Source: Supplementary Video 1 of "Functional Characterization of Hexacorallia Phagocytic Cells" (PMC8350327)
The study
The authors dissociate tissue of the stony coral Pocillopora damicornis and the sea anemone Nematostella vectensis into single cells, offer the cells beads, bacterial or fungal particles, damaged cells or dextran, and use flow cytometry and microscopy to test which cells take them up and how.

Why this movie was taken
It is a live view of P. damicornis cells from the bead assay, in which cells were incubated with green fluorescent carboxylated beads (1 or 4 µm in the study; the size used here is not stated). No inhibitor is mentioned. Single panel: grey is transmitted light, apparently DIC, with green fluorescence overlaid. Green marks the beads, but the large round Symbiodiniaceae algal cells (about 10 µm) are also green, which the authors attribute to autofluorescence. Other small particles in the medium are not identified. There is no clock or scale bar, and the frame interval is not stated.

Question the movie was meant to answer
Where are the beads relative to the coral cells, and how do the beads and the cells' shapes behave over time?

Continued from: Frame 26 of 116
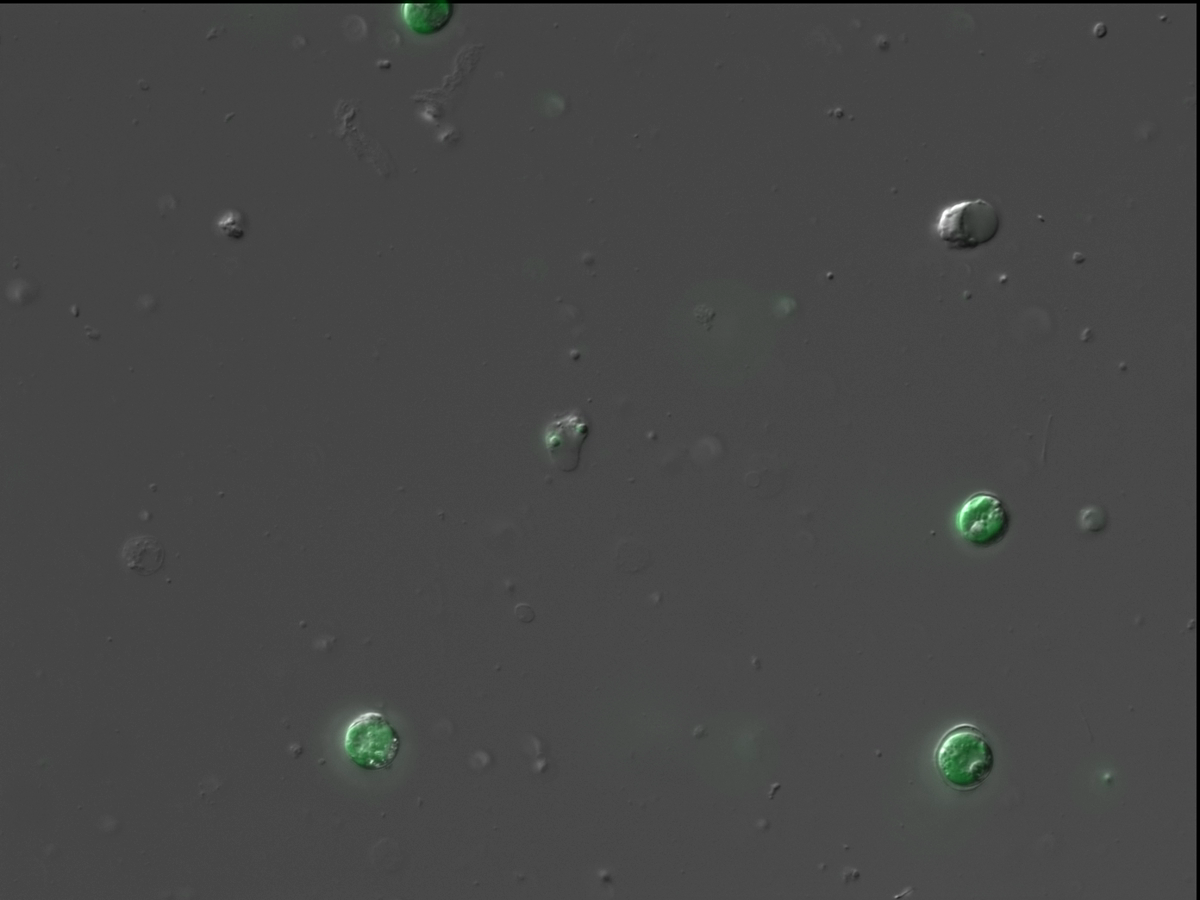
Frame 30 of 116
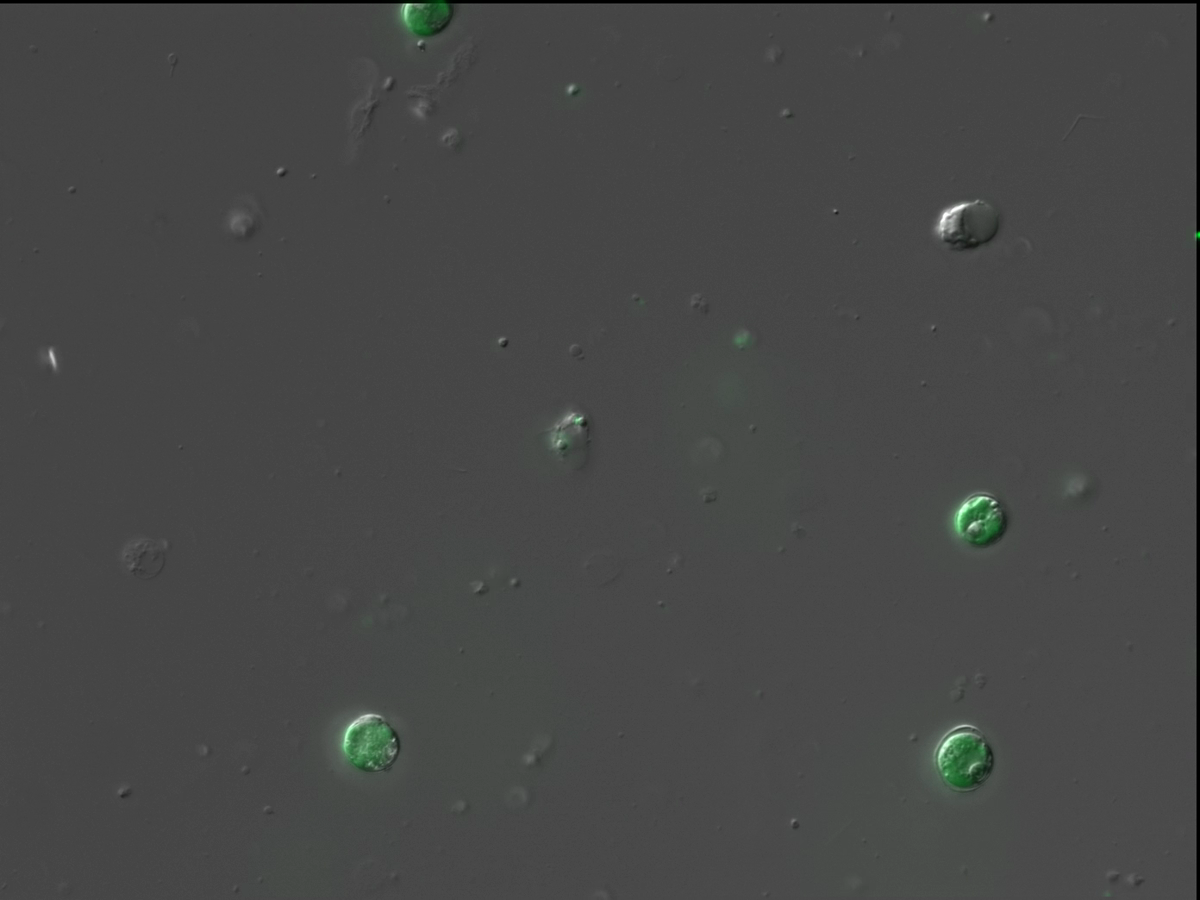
The bead-carrying cell stays almost unchanged through frame 29, with its smooth lobe drawn in at a waist and both beads steady. The last step is not a response of the cell. At frame 30 the loose particles, the debris strands, the algae and the cell itself all return to the arrangement of frame 1, which freely drifting particles could not do. Frame 30 is therefore probably a second, closely timed exposure of the first moment, as when several focal series are stored one after another. The apparent turn of the bead pair and the faint lobe edge at frame 30 repeat the cell's starting state and say nothing about contraction or adhesion release.

Before that step, the cell had settled about 1 µm from its starting place after one outward lobe extension, tapering and re-rounding, with both beads retained. Engulfment versus surface binding remains open.

A bead on a small clear particle passes the lower alga without being captured. The filament by the upper alga changes between straight and kinked until frame 28, as a bent thread tumbling passively would. The algae look unchanged.

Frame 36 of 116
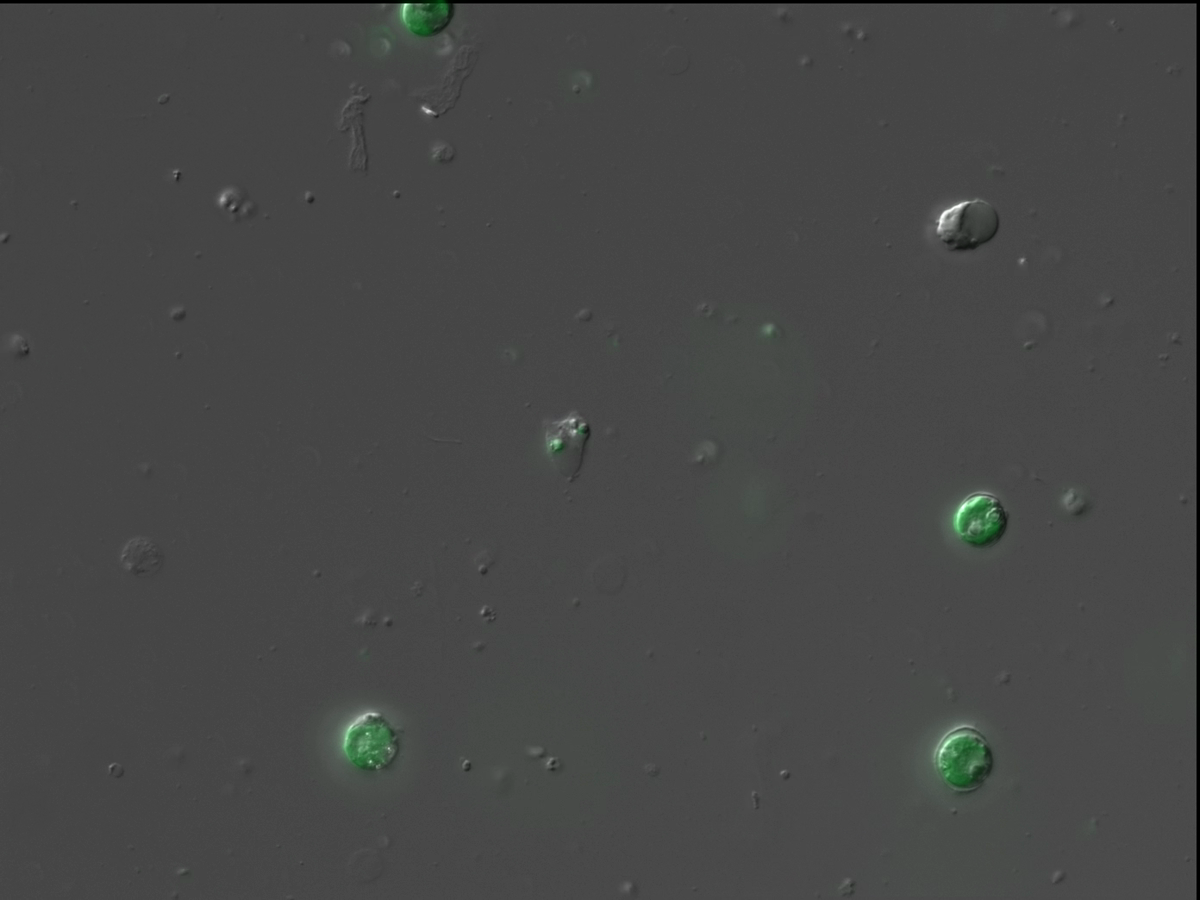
The bead-carrying cell turns and draws its margin into a point, as it did between frames 1 and 7. The loose particles again occupy the places they held in those frames, so this is the same event viewed at another focal depth, not a second response. The line joining the beads turns by about 15° in the first few steps and then stays almost steady, while the body moves by roughly 1–2 µm, with the upper bead shifting farthest. This is the cell's real early movement, probably a swing on its attachments under shifting cortical tension, although rocking in flow remains possible.

The margin's outline becomes clear as a longer rounded lobe, and its flanks then converge on a tip with a small foot, probably edge retraction around an adhesion. Seeing the taper at two depths makes tilt or defocus a poor explanation for it.

From frame 32 the lower bead is sharper than at the same moments in the first series and the upper one softer, which confirms that the two lie at different heights. Granules gather around the upper bead, and a clear area separates it from the lower one. Both stay in the body at nearly constant spacing, but engulfment remains unproven. Other bead signals drift without joining the cell, and the algae keep their round outlines.

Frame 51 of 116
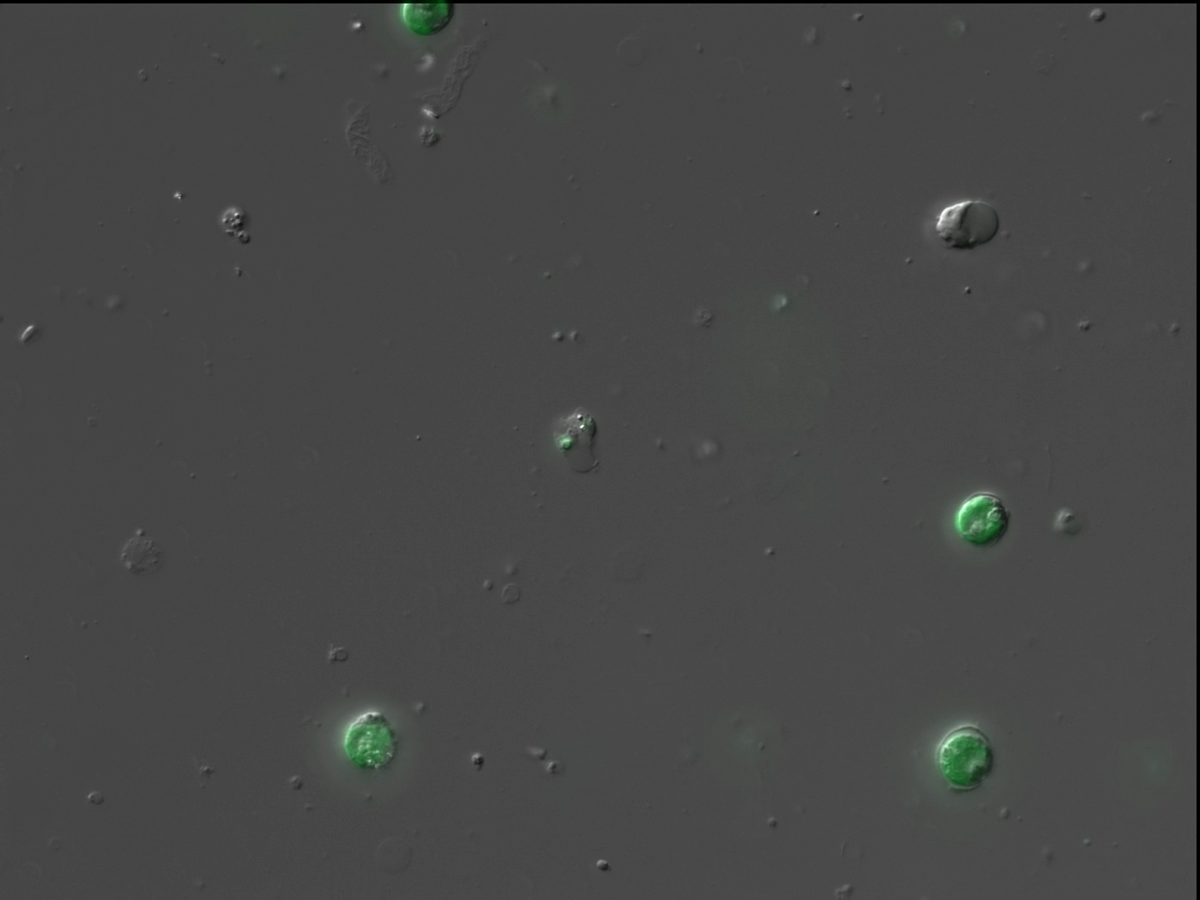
The bead-carrying cell swings toward its upper-bead side and widens its margin from a taper into a blunt edge. Loose particles still retrace frames 8–22, so this is the first series' movement seen at a second depth, and it confirms that movement independently. The body and both beads travel together by about 4 µm up to frame 48 and then start back, while the algae stay fixed. The lengthened taper meanwhile broadens into a blunt edge, and its small foot lies at the corner on the side toward which the body moves. An adhesion at that corner, with actin-driven spreading beside it, would explain both the pull and the shape. In spreading cells elsewhere, edge extension also runs in cycles tied to new adhesions [PMC2535565]. The early return argues against sustained migration.

Bead spacing is constant while the line joining the beads swings by about 15° and back, so cytoplasm or the whole cell is turning with both. The upper signal is softer than in the first series because this focal plane lies away from it, not because a bead is lost. Engulfment remains unproven.

Free beads drift past and none is captured. The algae and the large-inclusion cell keep their shapes.

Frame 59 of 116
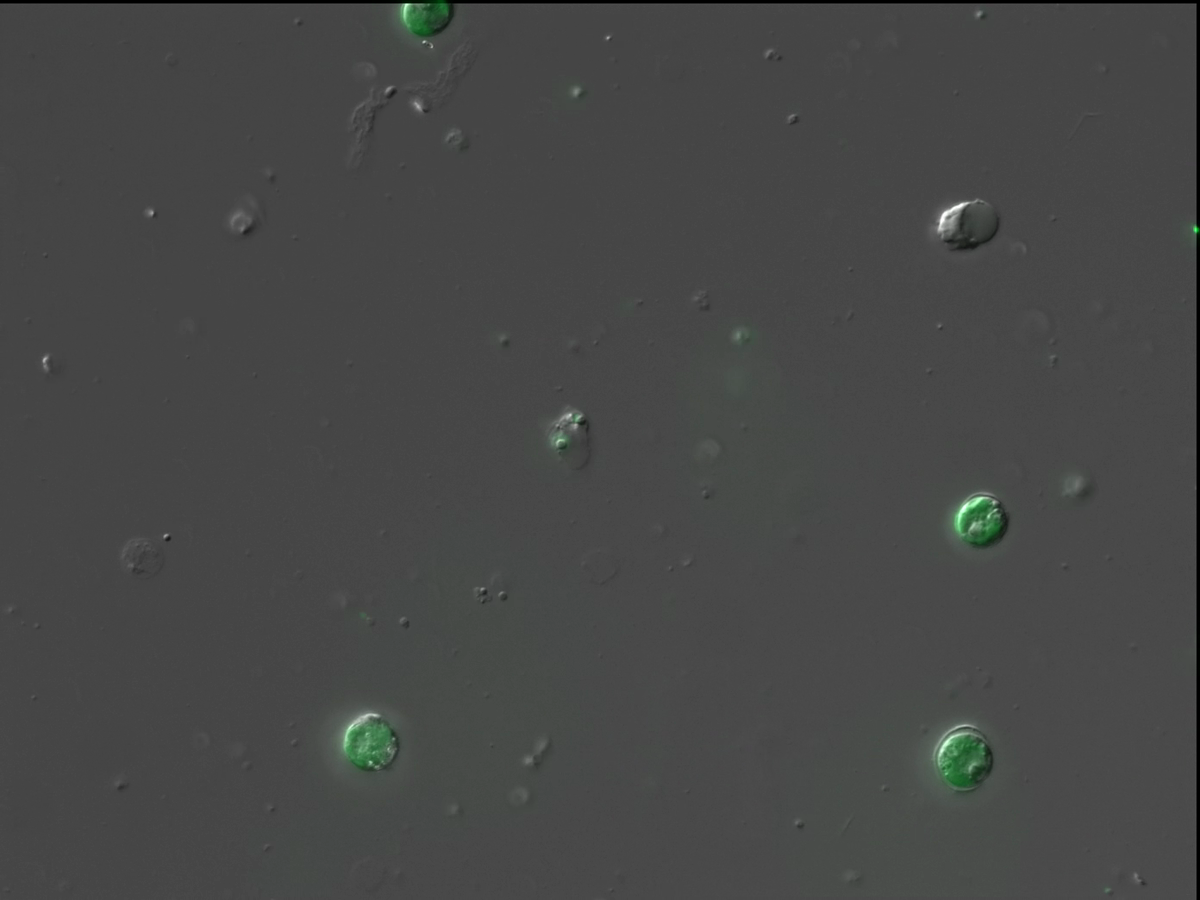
The bead-carrying cell releases the foot at the corner of its margin, rounds its lobe and returns toward its lower-bead side while keeping both beads. By frame 54 the foot no longer lies on the lobe's edge, and a smooth lobe with a slight waist remains. The lower bead moves back by about 2 µm over the interval and the bead pair turns. This matches frames 22–29 at a second depth, so the order of foot loss, rounding and return is a real feature of the cell, probably adhesion release followed by recoil or retraction.

The last step does not belong to this sequence. At frame 59 the loose particles, debris strands and cell again take up their places from frames 1 and 30, so the recording has gone back to the starting moment. The shorter, fainter lobe and clearer upper bead are the starting state once more. The algae's altered internal pattern is likewise the return of the focus of frames 1 and 30, not rolling.

The upper bead's recovery fits a focus effect rather than loss and regain. Engulfment remains unproven, and bead-bearing particles still pass without being captured.

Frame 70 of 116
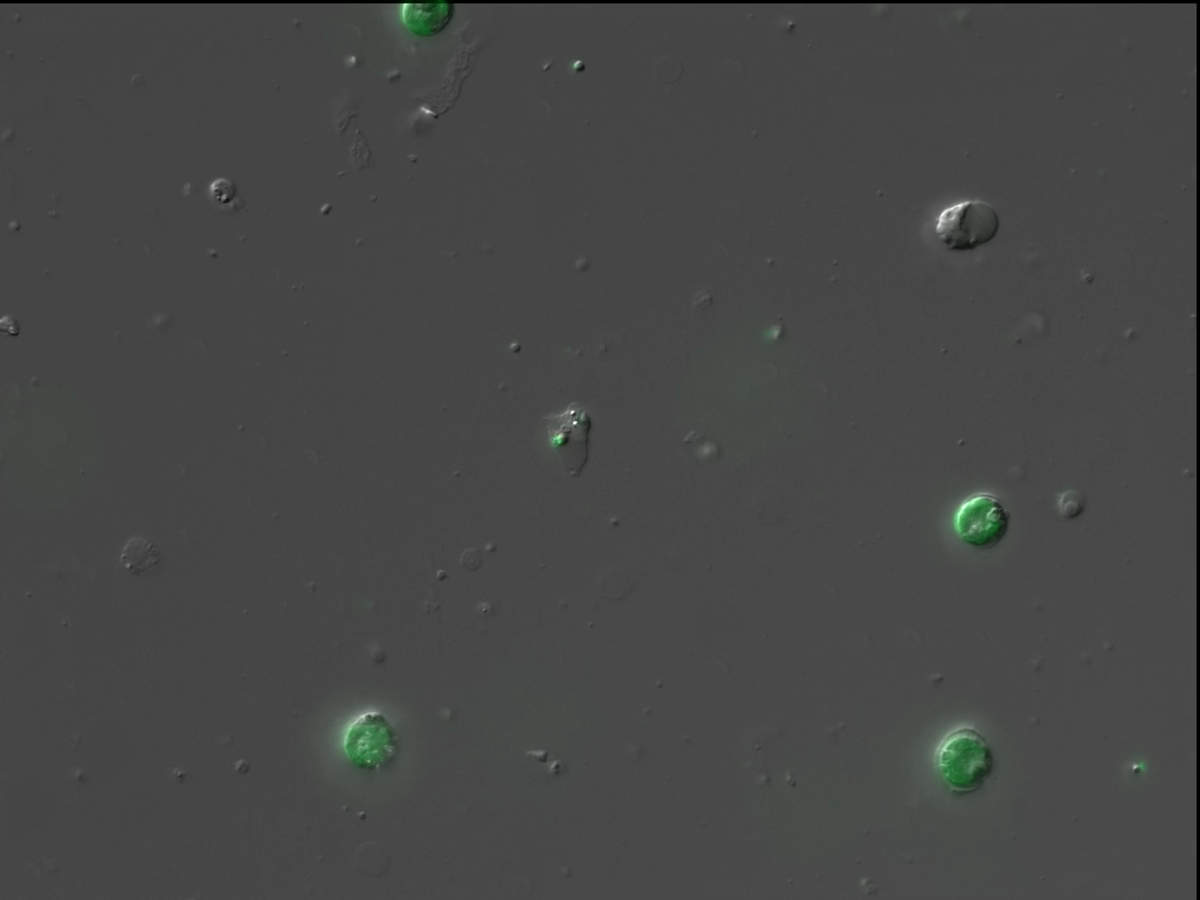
The bead-carrying cell draws its rounded lobe into a narrow taper ending in a small foot. The moving debris repeats the opening twelve frames, so this is the same lengthening and tapering seen at a third depth, not a fresh cycle after rounding. From frame 60 the plane cuts the thin margin sharply: the lobe is smooth and empty of granules, and a border of granular cytoplasm ends abruptly where it begins. This strengthens the reading of a thin, organelle-poor lamella that narrows around an adhesion at its tip.

This depth also shows a frayed, pointed margin on the opposite side of the body, near the lower bead. It was blurred or unseen at the first depth, so it need not have formed now. It could be a ruffle, or membrane still attached to the glass as a second anchor.

The lower bead becomes compact while the upper one spreads into a soft patch beside bright refractile granules, as expected from their different heights. Both keep their place in the body at similar spacing while the line joining them swings as before. Engulfment is not distinguished from surface binding.

A bead-bearing particle passes the lower alga without being captured. The algae hold position, and the blurring of their interiors after the first frame is a change of focus.

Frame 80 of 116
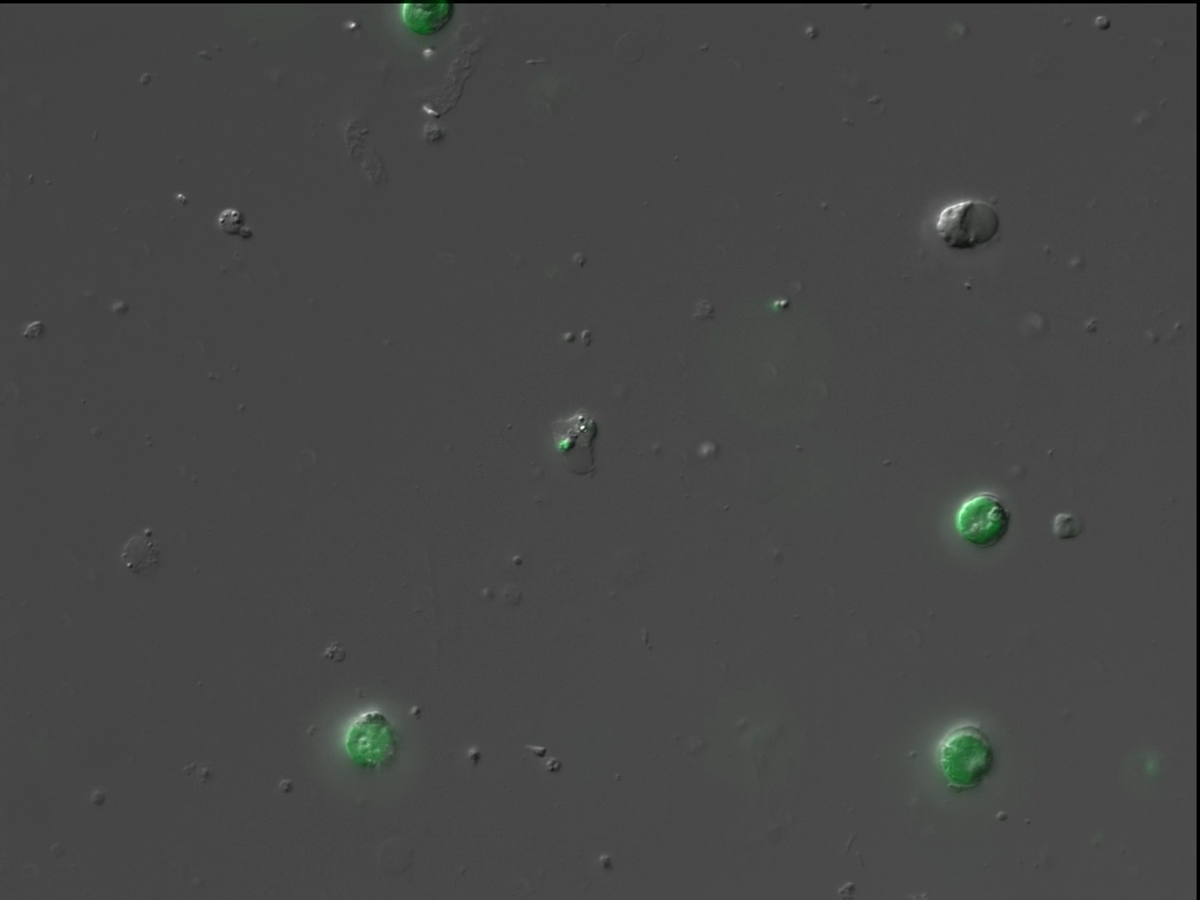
The bead-carrying cell swings toward its upper-bead side and back while its lobe widens beside a persistent foot. This retraces frames 12–22 and 41–51 at a third depth. The body moves about 3 µm one way by frame 77 and part of the way back by frame 80. The taper first extends along one straight flank to a ragged foot, and the edge beside it then broadens into a blunt end. The foot is present at all three depths shown so far and the body moves toward it, so it is probably an adhesion under load, with actin refilling the edge beside it. The frayed margin on the opposite side stays visible, so the cell may be held between two attachments, though a filopodium or ruffle is not excluded.

Both beads travel with the body at similar spacing. A short chain of small granules is resolved between them where a clear area appeared at the first depth; this reflects the plane now in focus rather than rearranged cytoplasm. Engulfment remains unproven.

A nearby bead-bearing particle tumbles through focus without being captured, and the algae show no clear change.

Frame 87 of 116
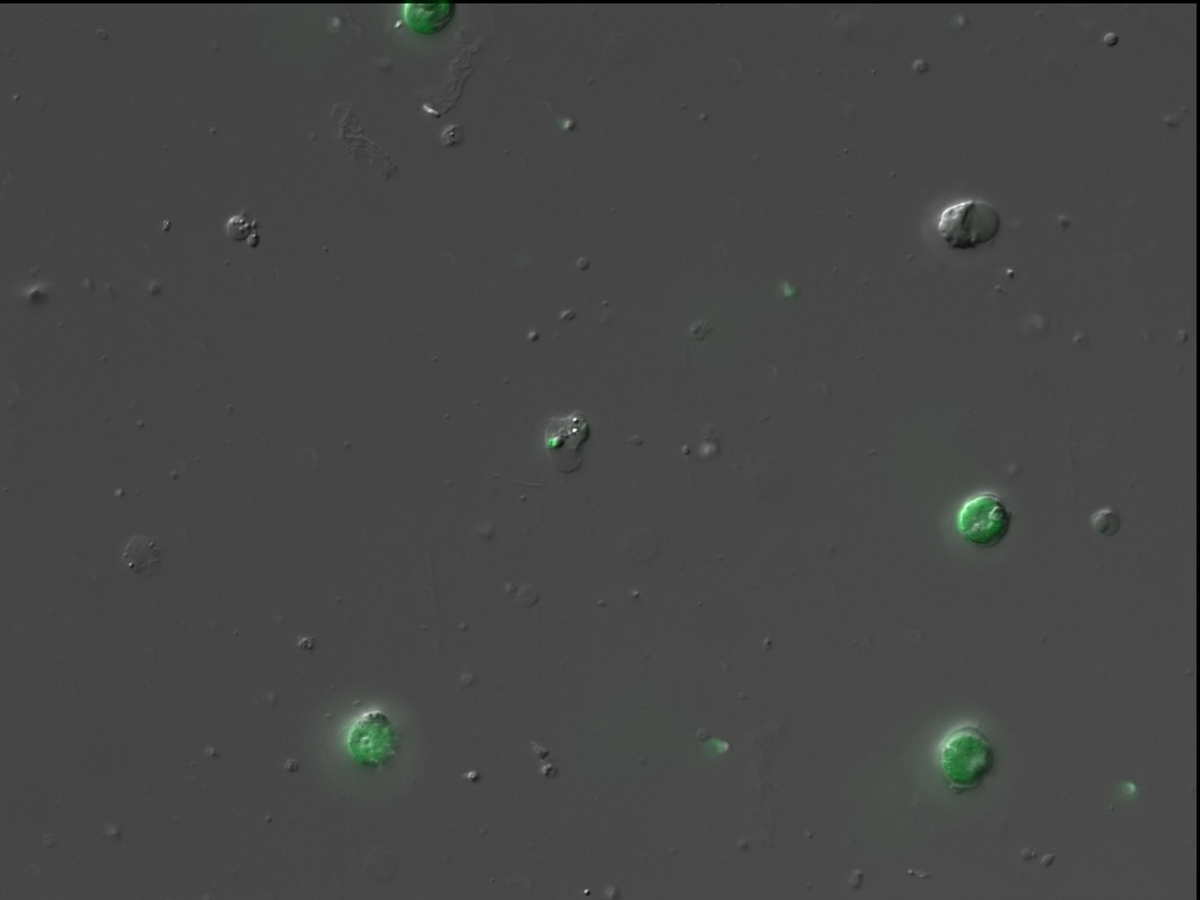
The bead-carrying cell loses its grip at the foot, rounds its lobe and moves back toward its lower-bead side, the same closing phase seen in frames 22–29 and 51–58 at other depths. This depth shows the release best. The foot lies on the lobe's corner until frame 82. From frame 83 it is only a thin spur along the flank while the lobe beside it becomes round, with a waist below the granular body. The body and lower bead move about 2 µm at the same time, mostly in the first half, while the algae barely move. Release at the foot, with cortical tension rounding the edge and the opposite attachment drawing the body over, would explain the order. The spur may be membrane left behind on the glass, as macrophages leave fragments when lamellipodia retract [PMC6750930].

The margin beside the lower bead is now broader and more square, so membrane has probably spread there as the lobe let go. The lower bead travels with the body; the upper signal persists as a soft patch among refractile granules, out of focus rather than lost. Retention still does not prove engulfment.

Several free beads sharpen and blur, but none is captured, and the algae look unchanged.

